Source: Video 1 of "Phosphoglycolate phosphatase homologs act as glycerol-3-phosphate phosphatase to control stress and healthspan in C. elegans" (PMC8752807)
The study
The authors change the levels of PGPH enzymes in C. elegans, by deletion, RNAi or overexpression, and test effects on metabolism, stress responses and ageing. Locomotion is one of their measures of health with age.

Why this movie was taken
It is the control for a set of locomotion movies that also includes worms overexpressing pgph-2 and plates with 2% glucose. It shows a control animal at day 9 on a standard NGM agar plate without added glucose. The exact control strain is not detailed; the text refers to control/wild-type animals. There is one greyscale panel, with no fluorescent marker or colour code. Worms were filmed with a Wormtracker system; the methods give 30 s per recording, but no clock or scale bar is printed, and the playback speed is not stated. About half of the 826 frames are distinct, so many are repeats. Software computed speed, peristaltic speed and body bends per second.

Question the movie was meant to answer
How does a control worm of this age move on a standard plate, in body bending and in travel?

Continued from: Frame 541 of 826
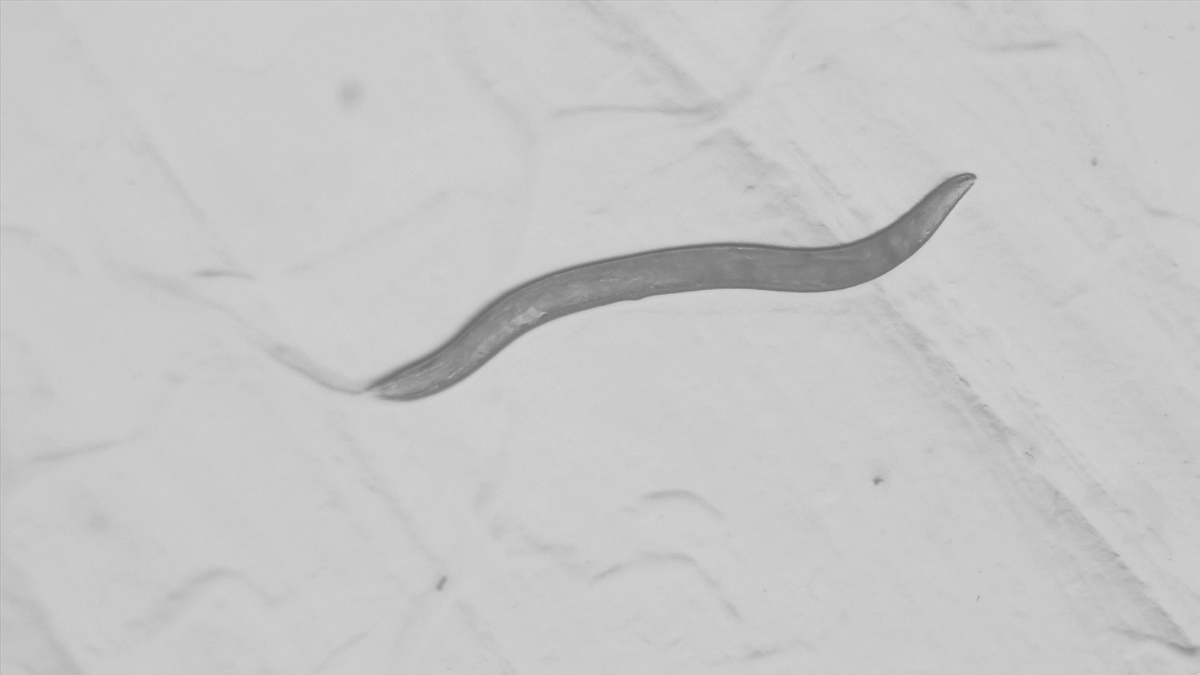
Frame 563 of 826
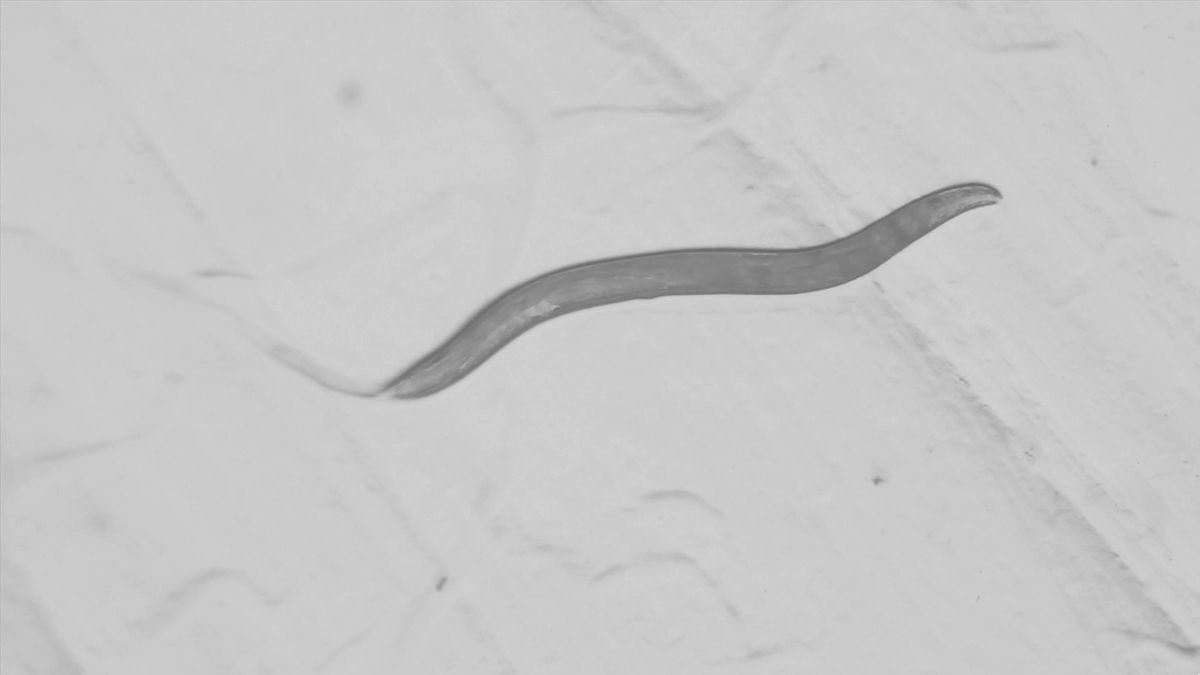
The worm is starting the next half of its crawling cycle: its head makes a real ventral bend, and the trunk moves forward faster with it. The slight ventral turn at the nose tip, which I left open, spreads back through the front of the head in two steps, with a short hold between them. Ventral head muscles are therefore probably shortening as dorsal ones relax, while the older dorsal bend moves behind the probable pharynx-gut boundary and flattens.

Tail and vulva-like bump advance together by about 2% of body length. If the movie spans 30 s, this took only 0.8 s, or about 2.6% per second. That is nearly twice the pace at the end of the last interval, so the restart has kept accelerating. The trunk can thus still be driven faster, which favours fluctuating forward command over a fixed muscle limit. The previous reversal that entered the neck began between frames 205 and 220, roughly 12 s ago, so the rhythm is irregular and my 5 s half-cycle does not represent it.

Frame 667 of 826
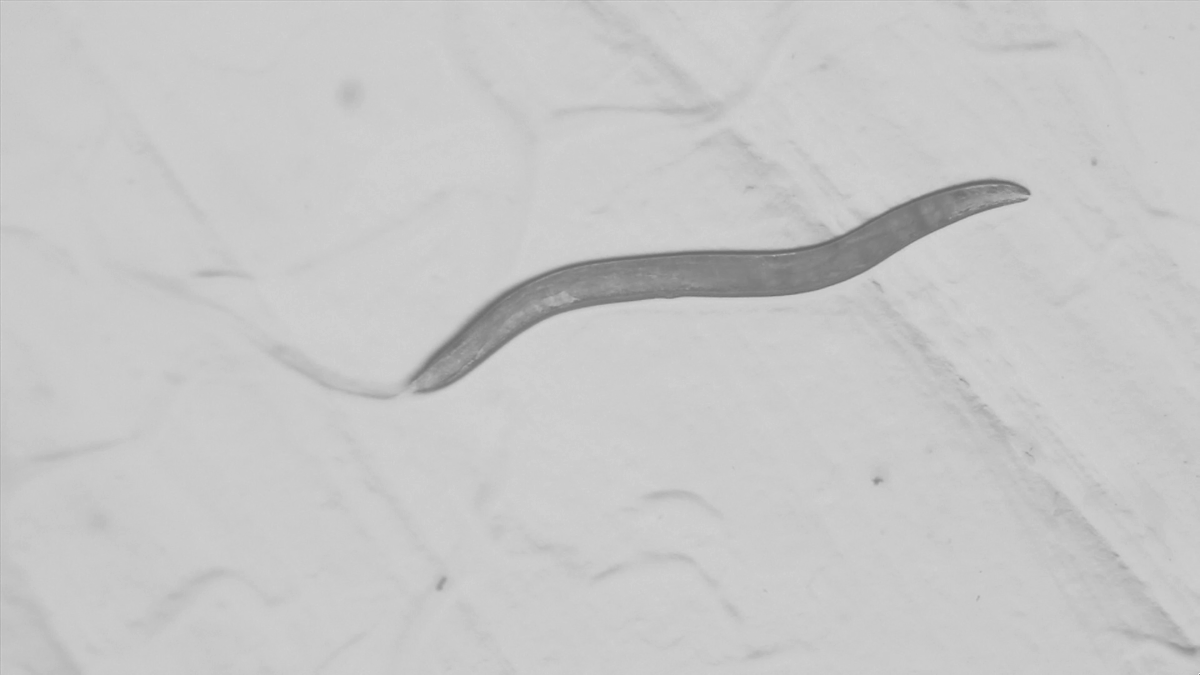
The worm finishes its spurt and then creeps forward, while its head swings across both sides. The head straightens from its ventral bend, curls clearly dorsal, returns ventral, curls dorsal again and ends ventral. If the movie spans 30 s, one full swing takes about 1.8 s. Each dorsal curl stays near the front of the head, whereas the final ventral bend reaches a little further into the neck. Head-muscle alternation is thus probably superimposed on a slower ventral phase passed to the neck.

Tail and vulva-like bump advance together by about 3.5% of body length. Nearly half of this comes in the first 0.7 s, at about 2% per second; afterwards the worm makes only about 0.6% per second. The older dorsal crest slips back by about 2%, so grip is better than in the earlier slipping phases. The groove lengthening directly behind the tail is probably this worm's own track.

The fast travel was therefore a brief spurt. Varying forward command still fits, but the low average speed could also include aged muscle or synaptic output.

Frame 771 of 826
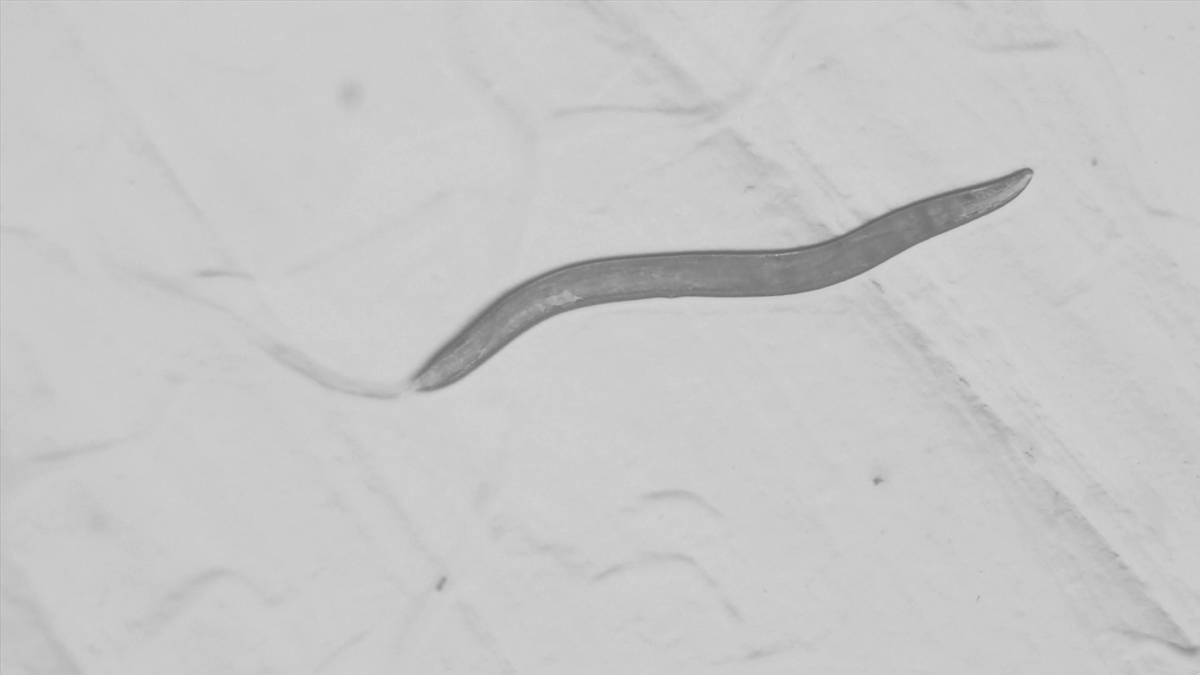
The worm stops travelling again, and this time its head movements shrink too. The nose first curls more strongly ventral, then alternates between small dorsal curls and nearly straight or slightly ventral positions, ending dorsal. After the first deep curl these swings cover well under half the angle of those in the last interval, although they are no slower. The ventral bend flattens, leaving only a shallow curve near the probable pharynx-gut boundary. This weakens my idea that a sustained ventral phase was being passed into the trunk: the older dorsal bend behind it barely moves.

Tail and vulva-like bump gain about 0.5–1% of body length, almost all at the start. If the movie spans 30 s, the trunk then holds completely still for about 3 s.

Head motor circuits and muscles are still active while propulsion is off, so counting head bends would badly overstate this worm's locomotion. Because head swings and travel fall together, a shared drop in drive explains the pause better than a failure of anterior-to-trunk coupling alone, although age could contribute to either.

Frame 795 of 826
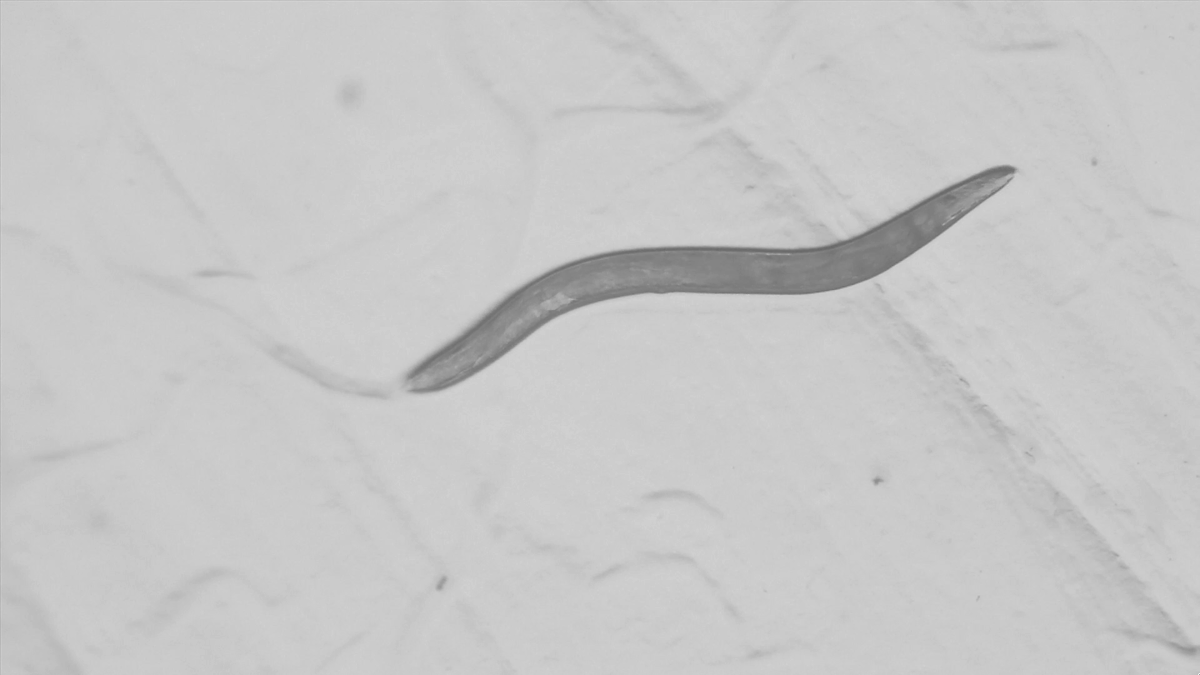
The worm is beginning to back up, so the last travel pause has led into a small reversal. The head's slight dorsal curl straightens first; the trunk begins to creep tailward almost at once, and the nose turns ventral while it does so. The retreat then quickens. The front withdraws most, by about 2.5% of body length at the pharynx-gut boundary, the trunk by 1–1.5%, and the tail tip by less than 1%, sliding back along the probable track. The dorsal bend behind the boundary deepens, and its crest moves headward on the agar, as expected if bends now start to run from tail to head.

In other work, AVA interneurons acting on A-type motor neurons promote backward crawling, while AVB and PVC act on B-type neurons for forward crawling; the two sides inhibit each other (PMC5780044). Here the balance has probably tipped toward the backward circuit, with no visible trigger. If the movie spans 30 s, this took about 0.9 s, most of the retreat within half that. Such a quick trunk response supports shifting command over fixed muscle failure for the last pause, though it does not exclude age-related weakness.

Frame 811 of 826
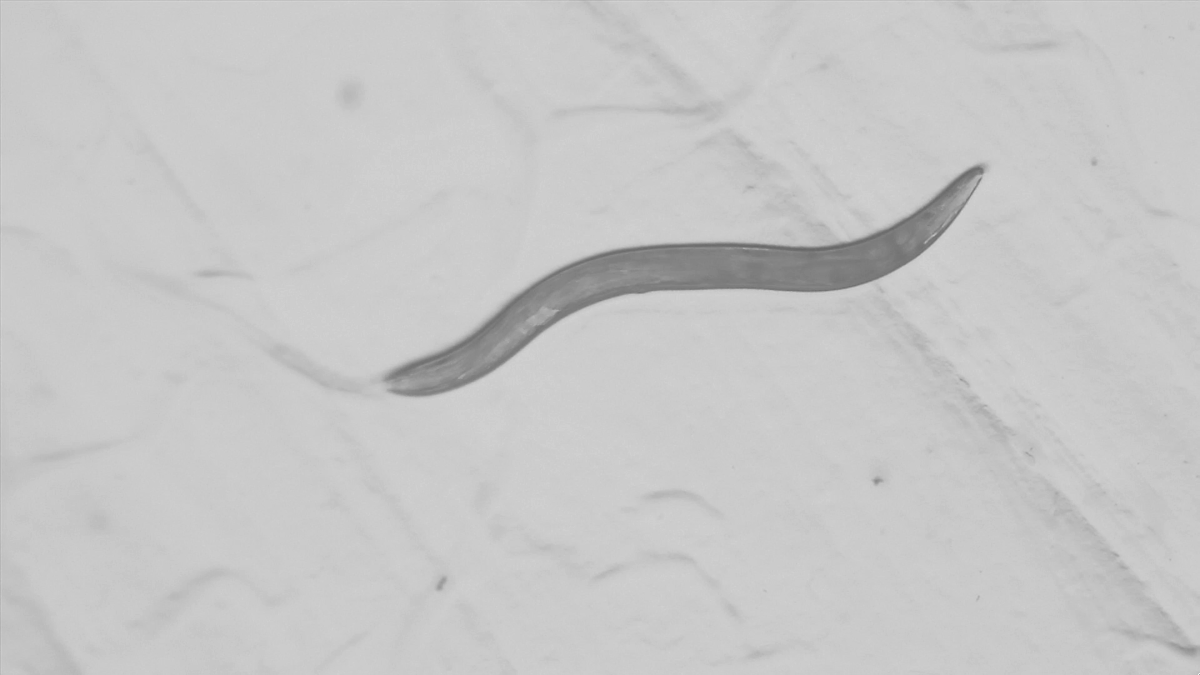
The worm is now clearly crawling backward, and the small retreat of the last note has become a sustained reversal. Tail and vulva-like bump slide tailward together by about 3% of body length, and the tail bends slightly dorsal as it re-enters the probable old track, either actively or guided by the groove. The dorsal bend behind the pharynx-gut boundary spreads headward through the neck, and the nose loses its ventral turn. This tail-to-head spread is what A-type motor neurons would produce, which strengthens the case for backward command.

If the movie spans 30 s, this took about 0.6 s, making the retreat roughly twice as fast as the forward spurt near frame 563. The trunk muscles can thus move this day 9 body much faster than its average travel suggests, so variable drive probably contributes to the slow crawling. The nose moves steadily without side-to-side flicks; in other work tyramine suppresses head swings during touch-evoked reversals, but this interval is too short to infer that here.

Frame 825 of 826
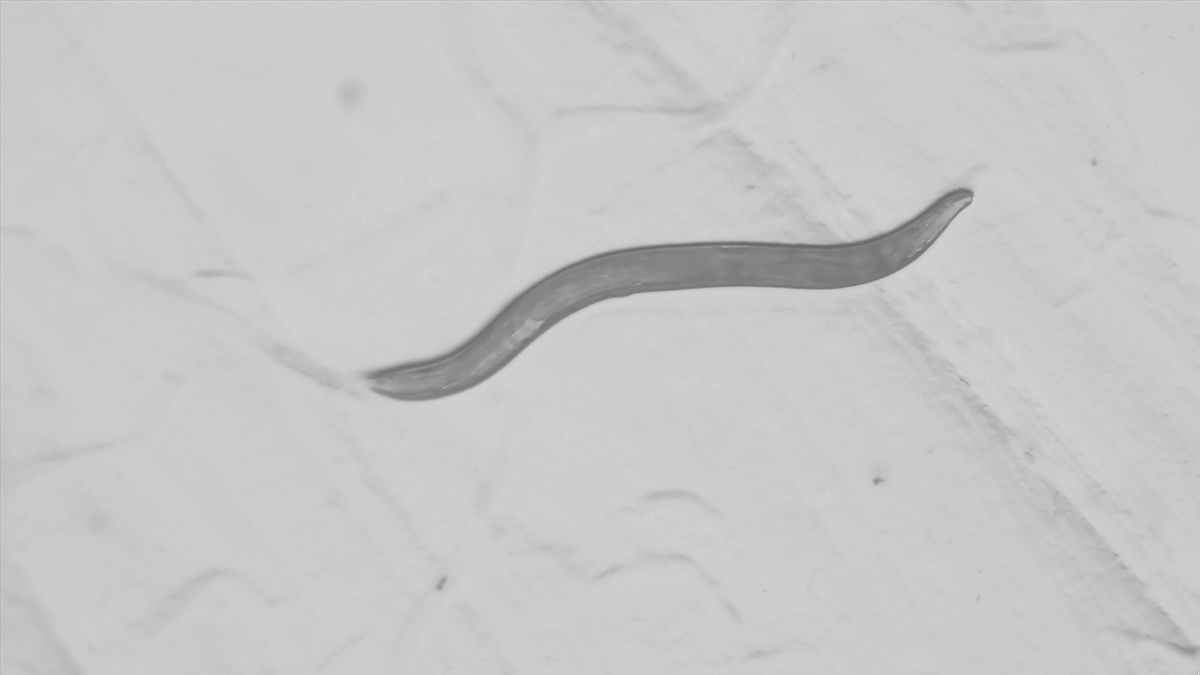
The worm is still backing up as the movie ends. Tail and vulva-like bump move tailward by another 2–3% of body length, while the trunk bends stay almost fixed on the agar. The body is thus sliding through its bends with good grip, as expected if A-type motor neurons are still passing bends from tail to head. The tail goes deeper into the old track, and the nose leaves a faint groove where it lay.

Midway, the nose tip begins a ventral turn that deepens to the end, while the neck stays dorsally bent. Ventral head muscles can therefore still act during retreat, so the earlier steady nose did not mean lasting suppression.

If the movie spans 30 s, this took about 0.5 s, at roughly the previous reversal speed. My rough estimates total under one-fifth of a body length forward, then about 7% backward. This worm bends its head often but travels little, with trunk capacity it rarely uses; variable drive probably contributes, but one animal cannot exclude ageing effects.

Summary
C. elegans crawls when motor neurons alternately shorten dorsal and ventral body wall muscle, passing bends along a body that grips the agar. Times assume the movie spans 30 s, which is uncertain: two companion clips have far fewer frames, and the opening second shows a stale body image. The head bent repeatedly, in cycles of mostly about 1–2 s, but only some bends entered the neck and moved slowly backward: a ventral bend (frame 169, 6 s), a dorsal one (frames 251–369, 9–13 s) and a shallow ventral one (frames 563–667, 20–24 s). An older dorsal bend drifted from the neck to the mid-body and died out there by frame 369.

Travel came in bouts. The trunk was nearly still to frame 95, crept forward to about frame 377 (14 s), stopped for about 5 s, restarted with a strong neck bend near frame 513 (19 s), spurted around frames 541–583, then slowed. It stopped again from about frame 690 (25 s) and reversed from about frame 777 (28 s). Measured along the body, it advanced about 18% of body length after frame 31 and retreated about 7%. A further 4% separates the stale opening picture from frame 31, over an unknown time.

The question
Partly answered. This day 9 control makes frequent head bends, but its front trunk bends are shallow and change slowly. About three bends enter the neck and none passes clearly through the whole body. Forward travel averages about 0.7% of body length per second over frames 31–690, with a spurt near 2.6% and pauses at zero; the reversal reaches about 5%. In other work wild-type maximum speed falls from day 6 and varies widely between worms by day 9 (PMC4656132), but that is a different measure. Absolute speed cannot be given without a scale bar or confirmed playback speed. One animal cannot represent the age group or show effects of pgph-2 or glucose.

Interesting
1. Most head bends do not propel the trunk. This need not be ageing: head-casts at about 1 Hz that end before the mid-body occur in normal forward crawling (PMC7014571). What is unusual here is how few bends propagate. Head swings and travel shrink together in frames 690–771, which suggests a shared drop in drive. I am confident of the mismatch, but not of its cause. Calcium imaging of head and trunk muscles at several ages, with optogenetic activation of AVB or B-type neurons, could test it.

2. The final reversal is about twice as fast as the forward spurt (frames 795–825). The trunk muscles therefore have capacity that forward crawling rarely uses, which points to the forward circuit. In other work, removing premotor interneurons and A-type neurons leaves an oscillating head slowly pulling a shallow body (PMC5780044), much like this worm's forward creeping. Transmitter release at motor synapses also falls from about day 7, before muscle fails (PMC3895751), but that alone would not spare reversals. I am fairly confident of the speed difference, but not that it is general. Longer recordings of many worms, with touch and AVA imaging, would test this.

3. The anterior lies across a broad furrow in the agar for most of the movie, and the front bends slip while the rear bend stays put. The furrow may impede grip or stimulate touch neurons, lowering travel independently of age. I am sure of the contact, but its effect is a guess. Filming the same worms on smooth and scored agar, with mec-4 mutants, would test it.

